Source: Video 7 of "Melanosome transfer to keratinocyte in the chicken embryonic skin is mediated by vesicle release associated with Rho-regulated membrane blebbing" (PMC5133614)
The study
The authors label melanocytes in pieces of chicken embryonic skin that keep their three-dimensional structure, film them live, and test how Rho signalling affects their behaviour.

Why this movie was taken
It is the Rho-inhibition movie, paired with an EGFP-only control. Neural crest cells, the melanocyte precursors, were electroporated at embryonic day 2 (E2) with doxycycline-inducible constructs; the Rho inhibitor botulinum C3 was switched on at E7 and the skin filmed at E9. Green is gapEGFP, a membrane-tethered EGFP marking the plasma membrane of electroporated cells; other skin cells are unlabelled. Single panel, confocal, 10 s between frames, 20 frames (190 s). No printed clock or scale bar.

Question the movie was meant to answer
What do the outline, surface and processes of melanocytes look like, and how do they change over time, when Rho is inhibited?

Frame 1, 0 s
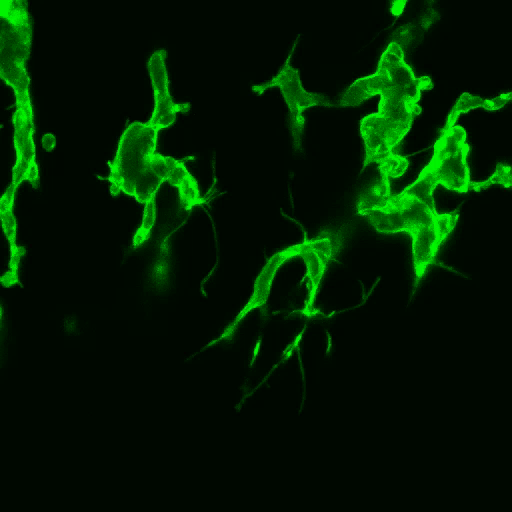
Melanocytes arise from the neural crest, settle in the skin and send out dendrites to hand pigment to neighbouring keratinocytes, which are present here but unlabelled. Their shape depends on a contractile actomyosin cortex beneath the plasma membrane. In other cells, RhoA acts through ROCK and formins to tension this cortex; where membrane detaches or the cortex breaks, pressure inflates a bleb, which a rebuilt cortex then pulls back. C3 ADP-ribosylates RhoA, B and C (PMC7551598), so inhibition should suppress this. These cells, however, are probably the EGFP-only controls: the file directly follows the vesicle-release movie of legend Video 5, which makes it Video 6. The expectation is then ordinary Rho activity and frequent blebs.

At this first moment the melanocytes are strongly branched. gapEGFP outlines broad cell bodies and thick arms, some tapering into long, thin processes, and the crescent-shaped cell's lower arm ends in a tuft of filopodia-like threads. Several short, separate segments are probably processes passing through the optical section. Rounded knobs bud from the cells on the right and cluster on the crescent cell's outer flank, and a small ring-shaped profile lies free beside the left-hand strand, either a released vesicle or a process cut in cross-section. Whether the knobs are active blebs or stable bulges cannot be judged until they are seen to grow or retract.

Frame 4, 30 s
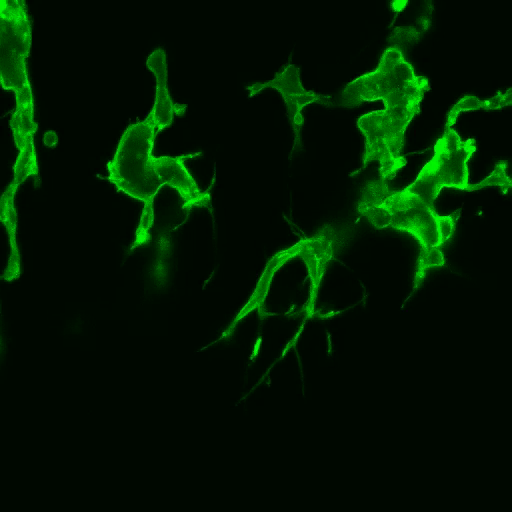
The melanocytes are actively blebbing, which settles the question left open at 0 s for at least some knobs. On the descending arm of the lower right cell, a small swelling appears by 10 s at the root of a long filopodium-like thread and becomes a smooth, rounded bulge by 20 s. It then barely grows by 30 s, with membrane signal marking its base. This fast growth and stall fits pressure pushing membrane off a weakened cortex. Meanwhile the curled bulge beneath the neighbouring cell shrinks into a small, crumpled, bright remnant, that cell's side knobs shrink, and the knobs on the crescent cell's outer flank are drawn in by 30 s, as expected if a rebuilt contractile cortex is pulling on them. Actin and myosin are not labelled, so this is inference.

Such cycling is what melanocytes with working Rho should show and not what strong inhibition predicts, in keeping with the EGFP control. Fine processes change independently: the crescent cell's tuft loses its shorter threads by 20 s, while a filopodium on its inner side lengthens, so protrusion and withdrawal run together on one cell. Some threads may simply leave the optical section. The free ring persists with no visible connection to a cell.

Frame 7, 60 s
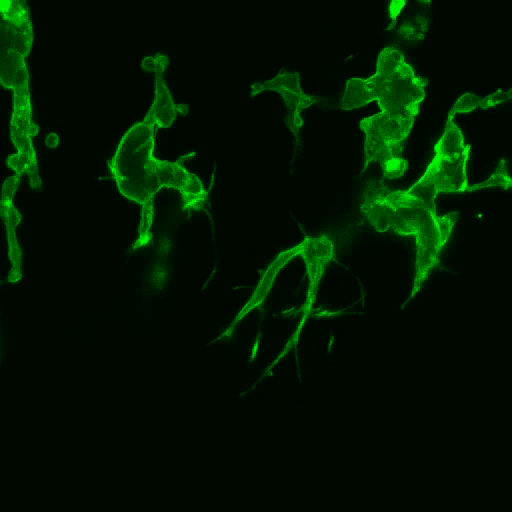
The melanocytes are now completing bleb cycles and starting new ones, so their cortex still appears able to contract and rebuild. The bulge on the lower right cell's descending arm, which inflated between 10 and 20 s, collapses to a pointed remnant by 40 s and then merges into the arm, which becomes somewhat broader. That retraction is quicker than the 1–2 min described for other cells (PMC4632591). Cytoplasm squeezed from the bleb, or pushed down from the cell body, may have filled the arm.

Elsewhere, the left strand buds several rounded knobs at once by 50 s, and the rounded tip of the crescent cell's upper process gives way to two small blebs by 60 s. The upper right cell swells smoothly along its side by 50 s, while rounded membrane re-forms around the bright remnant at its base. Its left lobe rounds up, and a curved membrane line inside the lobe shrinks to a small ring, perhaps a fold or a bleb crossing the section.

Such repeated inflation and retraction fits intact Rho-driven contraction, as expected of control cells. Several fine processes shorten meanwhile: the crescent cell's hooked lower thread is down to a stub by 60 s and the thread bridging the two cells on the right is gone by 50 s, though the crescent cell's longest process stays. Retraction or a focal shift could explain this.

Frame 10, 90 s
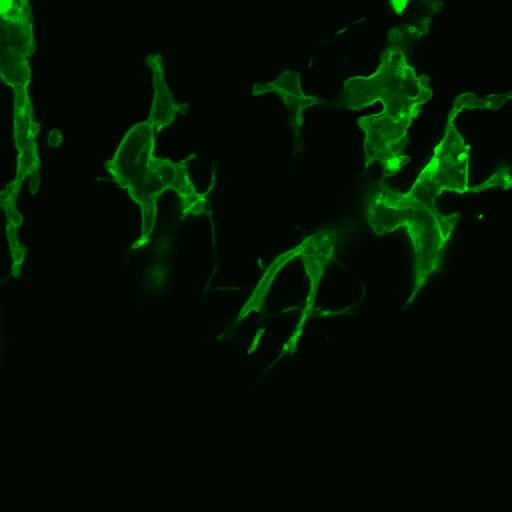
The melanocytes keep blebbing, with individual blebs at different stages, so pressure and cortical repair appear to be balanced locally rather than cell-wide. The upper right cell inflates a smooth, rounded bleb on its outer side between 70 and 80 s; by 90 s its outline is crumpled, with bright curved membrane at its base, probably an early stage of retraction. The membrane around that cell's basal remnant collapses by 80 s, then a pointed protrusion emerges there by 90 s. The crescent cell largely resorbs its paired tip blebs, while the lower right cell's folded end fills into one smooth lobe.

The small ring in the upper right cell's left lobe opens into a faint arc and vanishes, leaving one smooth lobe, as a fold would if it flattened.

The central, forked cell's long processes lose their distal ends, and its straight side branch has almost gone by 90 s, while one process gains a bright swelling at 80 s. This could be retraction gathering membrane, but new fine segments appearing elsewhere suggest a focal shift contributes. On the lower right cell's arm, the thread at the former bleb site shortens until it can no longer be seen by 80 s.

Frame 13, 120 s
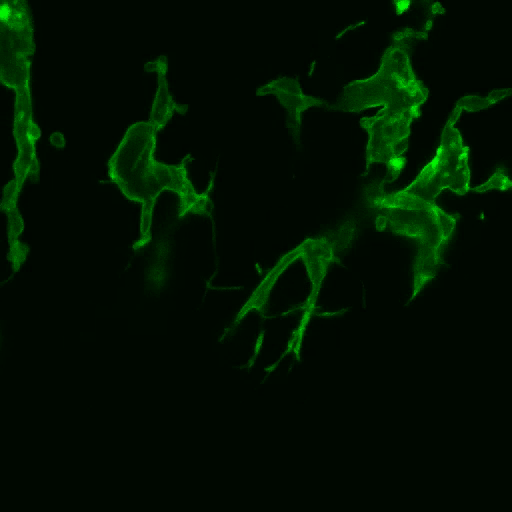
The melanocytes keep retracting old blebs while inflating new ones, so two minutes in, their cortex still shows no sign of losing contractility. The lower right cell's smooth lobe shrinks and wrinkles by 100 s and is largely gone by 110 s, leaving a small ring beside the cell that persists at 120 s. The ring may be a pinched-off vesicle, like the free one near the left strand, or a knob joined to the cell outside the optical section. In the upper right cell, the outer bleb crumples by 100 s into bright folds, and smooth membrane bulges outside them by 120 s. This suggests the retracted site detaches again before its cortex has fully sealed.

The crescent cell smooths its left flank and buds another bleb at its upper tip, while the left strand grows a new rounded knob.

The central cell's process tips reappear, now forked, as its curved process fades. Their loss at 90 s was therefore probably mostly focal drift, although the fork could be real remodelling.

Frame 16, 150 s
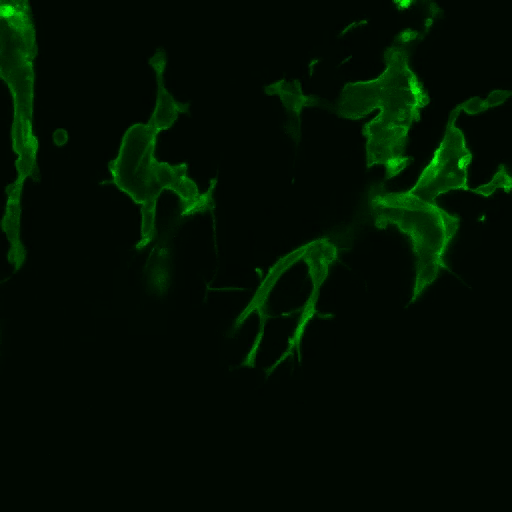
The melanocytes are mostly reabsorbing blebs in this interval while starting a few small ones, so cortical repair still follows detachment at 150 s. The upper right cell's outer bulge crumples by 130 s and compacts into a bright, ruffled band by 150 s. Excess membrane is probably being folded as a rebuilt cortex contracts beneath it; the second detachment suggested at 120 s did not lead to lasting expansion. A smooth bulge lower on that flank, seen at 130 s, also withdraws by 140 s. The neighbouring triangular cell inflates a small rounded knob by 150 s, and the left strand's knob of 120 s flattens.

The lower right cell's margin meets the small ring by 140 s, favouring an attached knob over the pinched-off vesicle considered earlier, though refilling or focal drift could contribute. On this cell's arm, a short stub at the site of the first bleb lengthens stepwise from 120 to 150 s into a thin, straight thread, about as long as the one seen there at 0 s. It is probably a regrowing filopodium, though sliding into focus is possible. On the crescent cell the opposite happens: its inner side process shortens into a blunt knob by 150 s. The central cell's isolated segment now joins its arm, supporting drift as the cause of the earlier gap.

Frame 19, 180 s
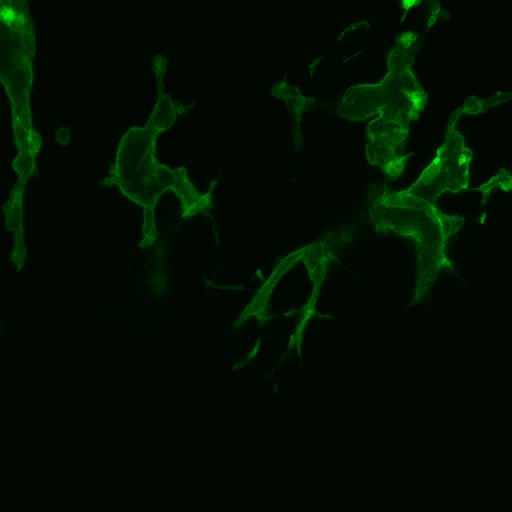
The melanocytes are still blebbing at three minutes, with retraction and new inflation side by side on the same cells. The upper right cell draws its ruffled outer band into a compact bright patch by 170 s, probably membrane folding over a contracting cortex. By 180 s its lower left flank bulges outward and its basal remnant has sharpened into a spike. The triangular cell pushes out a knob on its opposite flank by 170 s, and a round swelling forms on the beaded process above it by 180 s. The lower right cell expands a rounded lobe on its outer side.

Fine processes are active too. The crescent cell's outer flank puts out short pointed processes, and from 170 s a stub descends from the triangular cell's side process toward an isolated bright speck, which may be the end of the same process. The central cell's branch separates again as its apex blurs, so focal drift remains likelier than severing.

The free ring keeps its size, shape and brightness relative to the cells, which all dim together through bleaching. It has moved steadily away from the left strand since 0 s, by about three quarters of its own diameter, which suits a loose vesicle, though an oblique process sliding through the section is not excluded.

Sustained blebbing fits the EGFP control.

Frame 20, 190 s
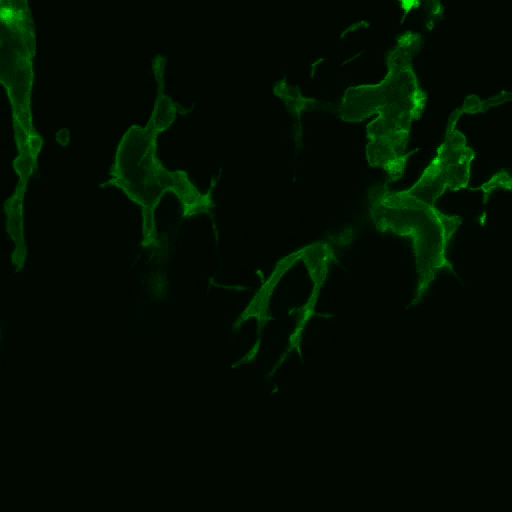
The melanocytes are still cycling blebs as the movie ends, with neighbouring patches of one cell's cortex in opposite phases. The lower right cell's outer lobe loses its rounded end and becomes a narrower, angular wedge within 10 s, consistent with early retraction. The triangular cell swells into a smooth shoulder below its upper process, while the bright fold on its outer flank disperses, perhaps as stored membrane unfolds. The swelling on that process holds its size. The upper right cell's lower left flank stops expanding and its internal folds fade, while the spike on its basal remnant lengthens into a thin, filopodium-like thread, so protrusion there is probably actin-driven rather than pressure-driven.

The central cell's separated branch reconnects to its arm, again favouring focal drift over severing.

Over 190 s, blebs inflate and retract within tens of seconds while the main arms largely persist. The partner movie with the same timing shows slender melanocytes with far fewer moving patches of outline and only one busy, ruffling tip, as the legend describes for C3. These blebbing cells are therefore almost certainly the EGFP-only control, and their cycling shows what melanocytes do with Rho left active.

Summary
Melanocytes balance intracellular pressure against an actomyosin cortex. In other cells, membrane that detaches from the cortex inflates as a bleb, and Rho-driven contraction helps pull it back. Here, gapEGFP shows branched melanocytes, almost certainly the EGFP-only control, whose surfaces change within tens of seconds while bodies and main arms largely persist. The lower right cell inflates a bulge on its descending arm between 10 and 20 s and withdraws it by 40–60 s. The upper right cell's outer bleb inflates at 70–80 s, crumples by 100 s, bulges again at 120 s and compacts into a bright band by 150 s. The crescent cell shows paired tip blebs at 60 s, largely resorbs them by 90 s and buds again by 120 s, while its flank smooths. The left strand buds several knobs at 50 s, and the triangular cell still swells at 190 s. Fine processes shorten and lengthen beside the blebs; the central, forked cell changes mainly through these, and focal drift probably explains many of their apparent breaks. Pressure, actin and myosin were not measured, so the mechanism is inferred.

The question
This movie supplies the baseline, not the Rho-inhibited state. Two things identify it as the control: it follows legend Video 5 in file order, and the other 20-frame movie, not this one, shows the marked loss of blebbing that the legend gives for C3. With Rho left active, melanocytes keep their main shape while blebs inflate and retract all over their surface (0–40, 50–60, 70–100, 120–150 and 190 s). The partner melanocytes have thinner, steadier arms with few blebs. In each 10 s step the cells here show about nine times as many moving patches per length of outline, or about three times if the partner was filmed at half the magnification; scale is unknown. Together the pair supports a need for Rho in this blebbing, as ROCK is needed in HEK293 cells (PMC3443220). It rests on one field each, in one optical section, and does not show whether Rho acts on bleb formation or retraction.

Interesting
1. A bleb and a filopodium share one site. On the lower right cell's arm, a thread stands where the bleb inflates at 10–20 s, shortens until lost by 80 s, and lengthens again from 120 to 160 s. Pressure-driven and actin-driven protrusion may compete there; the legend of Video 8 reports that ROCK inhibition stops blebbing and enhances filopodia. The sequence is fairly clear, though focal drift could mimic part of it. Test with volumetric imaging, an actin reporter and local Rho inhibition.

2. The upper right cell's retracted bleb leaves a bright folded patch that lasts from about 120 to 190 s. It may store membrane for later expansion. The patch is clear, its function a guess. Test with faster volumetric imaging, actin and myosin reporters and a membrane-tension probe.

3. A membrane-bounded ring beside the left strand keeps its size and relative brightness throughout and moves away from the strand by about three quarters of its diameter. It could be a shed vesicle, like the melanosome-containing one released in the study's E12 movie, or an oblique process sliding through the section. Confidence is low to moderate, since no release was seen. Test with z-stacks, a melanosome marker and labelled keratinocytes.

